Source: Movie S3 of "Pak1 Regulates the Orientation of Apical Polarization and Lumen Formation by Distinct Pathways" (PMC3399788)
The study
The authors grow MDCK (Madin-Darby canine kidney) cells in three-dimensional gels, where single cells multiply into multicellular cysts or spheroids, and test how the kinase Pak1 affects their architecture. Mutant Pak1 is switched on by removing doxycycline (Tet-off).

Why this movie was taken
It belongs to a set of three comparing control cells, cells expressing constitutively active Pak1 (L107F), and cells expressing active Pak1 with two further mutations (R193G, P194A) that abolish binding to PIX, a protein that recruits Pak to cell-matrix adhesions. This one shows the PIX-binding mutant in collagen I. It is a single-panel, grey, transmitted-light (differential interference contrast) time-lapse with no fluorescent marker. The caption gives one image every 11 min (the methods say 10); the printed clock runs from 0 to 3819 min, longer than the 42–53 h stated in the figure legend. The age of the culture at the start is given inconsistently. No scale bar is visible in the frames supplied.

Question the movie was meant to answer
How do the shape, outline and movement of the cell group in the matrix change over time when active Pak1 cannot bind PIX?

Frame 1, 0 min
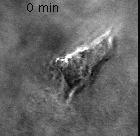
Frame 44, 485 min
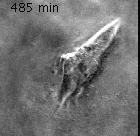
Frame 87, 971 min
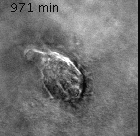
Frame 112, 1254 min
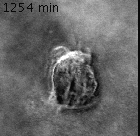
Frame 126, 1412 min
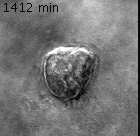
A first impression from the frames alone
Long extensions reuse one direction despite about 20 h of rounding. Seen: a tapered corner at 0 min, the long spike at 361-542 min, the small projection at 2180 min and the whole late process (2723-3819 min) point in much the same direction, with a long compact period between. Other directions are tried only early (lower end, and one flank at about 1062-1197 min). Inference: the memory may lie in the gel, as a track or aligned fibres left by the first spike, rather than in the cells, whose interior texture keeps rearranging in between. An early strain pattern leaving a preferred path would be matrix memory. One group gives few independent events, and the gel drifts slightly.

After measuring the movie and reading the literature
Cell cluster later re-extends toward its earlier side
One cluster of kidney cells in a collagen gel stretched one way, rounded up for about a day, then stretched toward the same side once more, but one strong return in one cluster cannot separate chance, a fixed outside cue, or a trace left in the gel.

What would decide the matter could not be done: the collagen is not imaged, nothing is perturbed, and there is one cluster of this genotype. The result is one sustained return to an earlier side in one of one cluster.

That return is real. From body to tip, the early upper-right process lies at 46-53° and the late one at 46-53°, moving to 57-59° at the end. Texture just outside the body shows the same sector occupied at 0-622, 1062-1220 and 2644-3819 min, with 23.7 h below threshold before the last. The profiles correlate at 0.61, or 0.69 with the round-phase halo removed. The match depends partly on where I placed the body: with 60 jittered placements, zero rotation was best in 22 of 60 raw and 52 of 60 corrected. At lower thresholds the gap shrinks to about 11 h.

Several measurements go against the first reader's account. Lower-left processes appeared at about 1254 and 1593-1740 min, so other directions were not tried only early; the paper's figure shows the second, at 1728 min. Of four early quadrants, two were re-used and two were not. The 2180-min nub is visible, but its profile does not match. The late tips end about 20 pixels off the early line after drift correction, beyond the 6-7 pixel disagreement between drift estimates. This is reuse of a side, not clear reuse of a track.

DIC shading favours the upper-right/lower-left axis, so processes across it may be missed, but it does not favour one end. Drift cannot rotate a process.

The cause is open. A return to the one main early direction would happen by chance about 8% of the time, and 25-33% if any earlier direction counted. A standing bias from gel texture, tension or blurred neighbours would look the same, and re-use of opposite ends of one axis suits it. No track was seen in the gel at the pole, but a line fainter than about 10 grey levels would have been missed. The control stays round and active-Pak1 arms re-extend toward escaped cells, so 0 of 2 movies repeat the sequence and neither tests it.

The paper shows the early spike, calls such structures transient, and ends its montage at 2113 min, before the late process; I found no mention of direction. The nearest published result is plastic collagen around mammary branches, with a cage that outlasts branch collapse; MDCK cells also follow their own footprints on flat substrates. What remains new is only the sequence, seen once. Early-late angle correlation across many clusters, with collagen reflection imaging, would settle it.

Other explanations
Matrix memory (collagen alignment, plastic strain or a channel left by the first spike), about 0.2. For: angle match, silent gap, three clear uses of the pole, published collagen plasticity (PMC8115695). Against: no track stands out at the pole in drift-corrected round-phase averages; texture energy there (10.5-12.9) is within the other sectors' range (8.7-16.6); the line score at 45° (3.2-4.1) is below many other directions (up to 8.5). That test is weak: an injected line had to reach about 10 grey levels to exceed all other directions, so a fainter track would be missed, and DIC may not show fibres. Lower-left also had long early processes and lasting debris-like specks, yet was re-used only briefly and then abandoned. Late tips end about 20 px off the early line.
Memory in the cells (lasting leader cells or polarity), about 0.1. Untested: my rotation estimate was unreliable (interframe r about 0.3); the paper reports rotation in this genotype.
DIC detection bias as sole cause, about 0.01: equal for both ends of the axis.
Stage or gel drift, about 0.01: translation cannot create or rotate a process.

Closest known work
Nearest: PMC8115695 (passages opened): mammary organoid branches in collagen I move back and forth, deform and align collagen plastically, fibre alignment survives cytochalasin relaxation, and the collagen cage keeps its structure after the branch collapses. Same: collective extension in collagen I, matrix that keeps history. Differs: collagen imaged and perturbed; no day-long rounding and re-extension in the passages read. Left as new: only the sequence extend, round up for about a day, re-extend to the same side, seen once.
PMC8257581 (passages opened): MDCK cells leave long-lived footprints that steer later paths; single cells on 1D/2D adhesive substrates.
PMC8956187 (passages opened): single HT-1080 cells align collagen and so raise their own persistence; no retraction of a group.
PMC10760762 (passages opened): tumour organoids elongate along pre-aligned collagen; supports the standing-bias rival.
PMC4589685 and PMC11322918: search summaries only, not opened; fibre alignment directs protrusions or branching.

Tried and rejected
Automatic outline segmentation failed on round and late frames and was not used. One drift script crashed and was replaced. The structure-tensor test for a gel track found no excess at the pole; its positive control was the process itself. A line search with injected lines also found nothing, but is blind below about 10 grey levels. Rotation by polar correlation correlated too poorly to use. The S2 polar map merges the escaped cell with the arm, so it is only descriptive.

